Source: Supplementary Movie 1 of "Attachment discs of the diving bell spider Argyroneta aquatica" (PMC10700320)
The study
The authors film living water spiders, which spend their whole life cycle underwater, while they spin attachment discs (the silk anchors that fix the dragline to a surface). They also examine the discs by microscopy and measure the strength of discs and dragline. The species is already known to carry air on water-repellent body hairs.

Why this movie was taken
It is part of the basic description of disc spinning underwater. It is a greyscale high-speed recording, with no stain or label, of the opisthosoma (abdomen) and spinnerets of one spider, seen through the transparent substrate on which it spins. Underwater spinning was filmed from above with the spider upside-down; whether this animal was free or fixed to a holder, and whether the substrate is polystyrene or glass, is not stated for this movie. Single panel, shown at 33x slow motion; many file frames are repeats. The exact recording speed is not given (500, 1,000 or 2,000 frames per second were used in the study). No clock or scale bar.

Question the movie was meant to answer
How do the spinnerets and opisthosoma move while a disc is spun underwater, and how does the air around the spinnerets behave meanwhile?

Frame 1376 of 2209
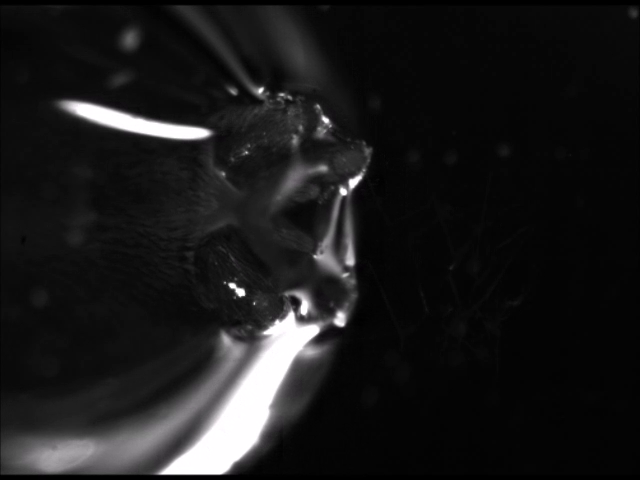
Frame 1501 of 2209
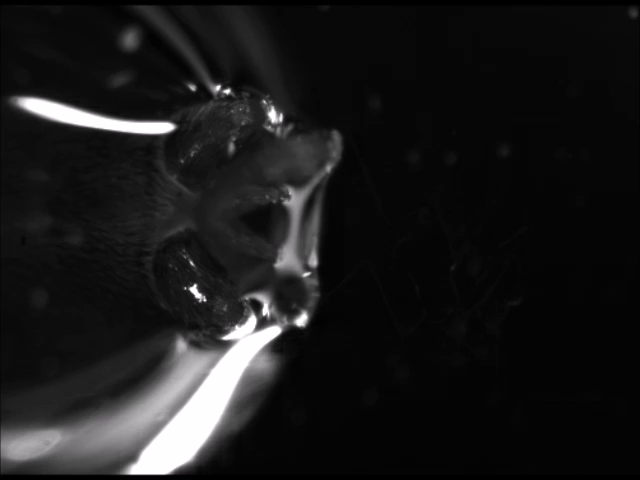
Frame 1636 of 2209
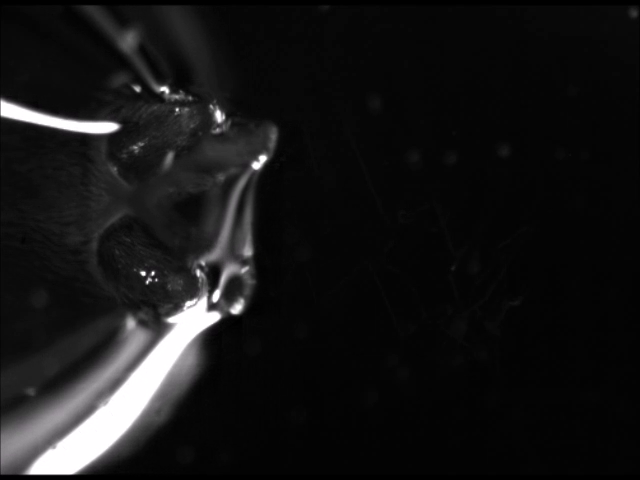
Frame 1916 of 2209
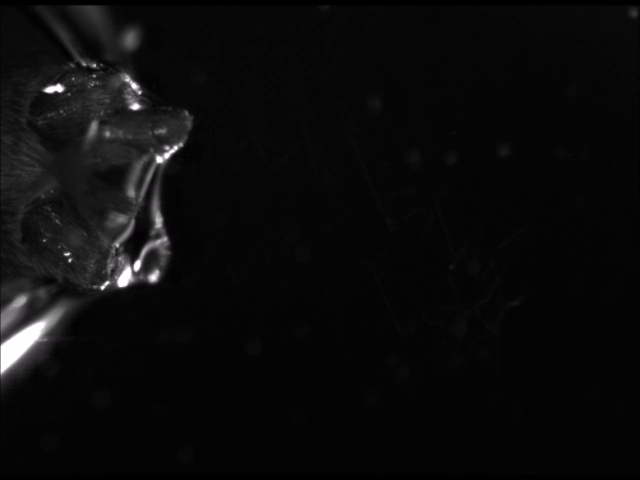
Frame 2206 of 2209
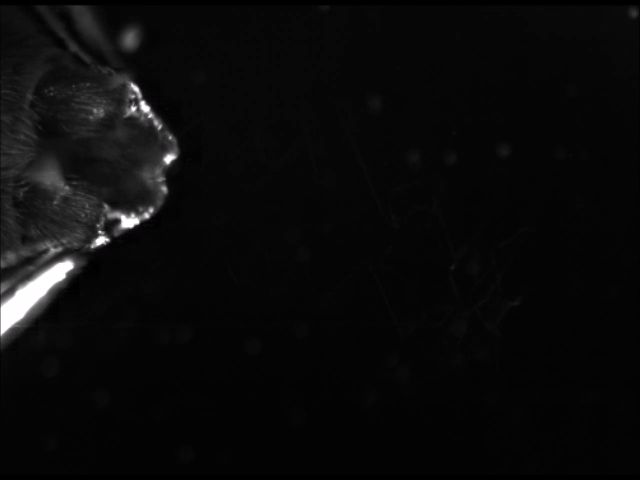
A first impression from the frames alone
Two parallel zigzag threads record individual outward and inward strokes during retreat. Angled lines fixed to the substrate appear in ground the tip has left, one series per side, with corners near places where the large spinnerets reversed. One stroke would then lay one fibre segment, so step length records withdrawal per stroke. The tangle lies where side-to-side strokes were made, implying that one disc has a crossed, dense part and a sparse, ordered part. The lines and their fixed position are seen; that they are piriform fibres is inference from spider spinning biology.

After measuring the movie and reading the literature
Water spider's anchor threads follow its spinneret strokes
As one water spider backed away, angled threads were left on the surface with corners close to where its two front spinnerets turned round; the paper already shows this pattern, and the threads are more likely its safety line than its glue fibres.

The water spider anchors its dragline by sweeping its two anterior spinnerets apart and together while the abdomen draws back. The first reader saw two faint zigzag threads in the vacated ground and read them as piriform fibres, one segment per stroke.

Two parts of that reading are not established. Of 14 strokes examined, 8 have a segment that stands out from control lines and 6 do not. Silk type cannot be tested in this movie.

The threads themselves are real. Averaging late frames shows one zigzag per side and a tangle where the bout began, and they hold their place as the spider leaves. The visible tangle ground was empty at frames 529-589 and filled by 1121.

I tracked both anterior spinnerets, whose identity Fig. 2 confirms. All 16 thread corners lie within 14 px of a turning point of the same kind along the retreat axis, 6 px on average against a 48-px step. Random shifts give 12.2 px and do as well in 2.8% of draws; turning points of the opposite kind lie 21.7 px away. Corners were read by hand, not blind. Automatic fits were weaker: one could not tell the real upper path from a mirrored one, and another preferred it only slightly. Early in the bout there was little net retreat and the spinnerets closed to 32-40 px; during the zigzag they closed to 85-92 px and retreated 38-49 px per cycle. This goes with a tangle followed by two ordered series, in one disc.

The missing segments do not follow stroke direction clearly: 4 of 8 outward and 4 of 6 inward strokes pass. Slope fits better, with 6 of 7 of one slope and 2 of 7 of the other, so lighting or compression may hide some; this is inference. The posterior spinnerets move in step and are a poorer but not excluded source.

The silk is more likely dragline. Fig. 5b draws the dragline as a sharp zigzag on each side below a crossed tangle, with piriform silk in broad fans, and the text says the dragline fibres' 'courses follow the movements of the anterior spinnerets'. Fig. 4 plots matching tracks. Supplementary Movie 2 repeats the movement but hides the ground.

The biology is therefore in the source paper. What remains is a same-disc comparison of strokes and corners in one bout, a modest confirmation.

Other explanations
1. Piriform fibres or a bundle (first reader): about 20%. For: piriform silk also follows the strokes. Against: in Fig. 5 it forms wide fans of many fibres, not one sharp-cornered line. Untested in this disc; would need electron microscopy.
2. Silk from the posterior spinnerets at the trailing tip: about 7%. For: they move in step, and with any offset allowed they fit 7.5 px upper (offset -70 px) and 5.9 px lower. Against: within +/-25 px they fit worse than own anterior spinneret (11.2 vs 7.3; 10.4 vs 4.0), and the upper tip swings too little for the 120-px first segment (that track jumped to dust in places).
3. Old silk: under 5%. Against: tangle ground empty at 529-589, corners match this bout. Zigzag ground itself not checkable.
4. Compression or display artefact making the lines: under 5%. Lines are oblique and stay put. Compression may still remove faint segments.

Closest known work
PMC10700320 (source, opened): same species, spinneret zigzag, dragline zigzag and crossed centre in finished discs, and the stated link between them. Left as new: only a same-disc comparison of strokes and corners, in one bout.
PMC11289648 (opened, passages): nearest other paper opened; cellar spider anchors filmed through glass at 1000 fps to find the spigots used; a glue puddle rather than many fine trails; no stroke-by-stroke step in the passages read.
PMC8046689 and PMC12669833 (not opened, search abstracts only): cribellate spinneret kinematics; wet adhesion of riparian discs.

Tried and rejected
Came out against or did not discriminate:
- Ridge-score fit with a free body-fixed spigot: mirrored upper track 0.246 beat real 0.237; lower optimum (0.270 vs 0.212 mirrored) lay near the base of the spinneret, an implausible source.
- Thread-to-path distance: real only slightly better than mirrored (7.3 vs 8.8 upper; 4.0 vs 4.7 lower); lower threads fitted the opposite spinneret's shifted path slightly better (3.7); upper threads fitted slightly better (6.7 px) with a +48 px shift, one whole step.
- Straight-chord contrast: 6 of 14 strokes fail. A second, mid-time window was contaminated by the spider and not used.
- Posterior-tip tracking jumped to dust in some frames.
- Fading of tangle lines after about frame 1377: compression or loose silk, unresolved.
Could not be run: electron microscopy of this disc, blind corner reading by a second person, a second movie with bare ground.

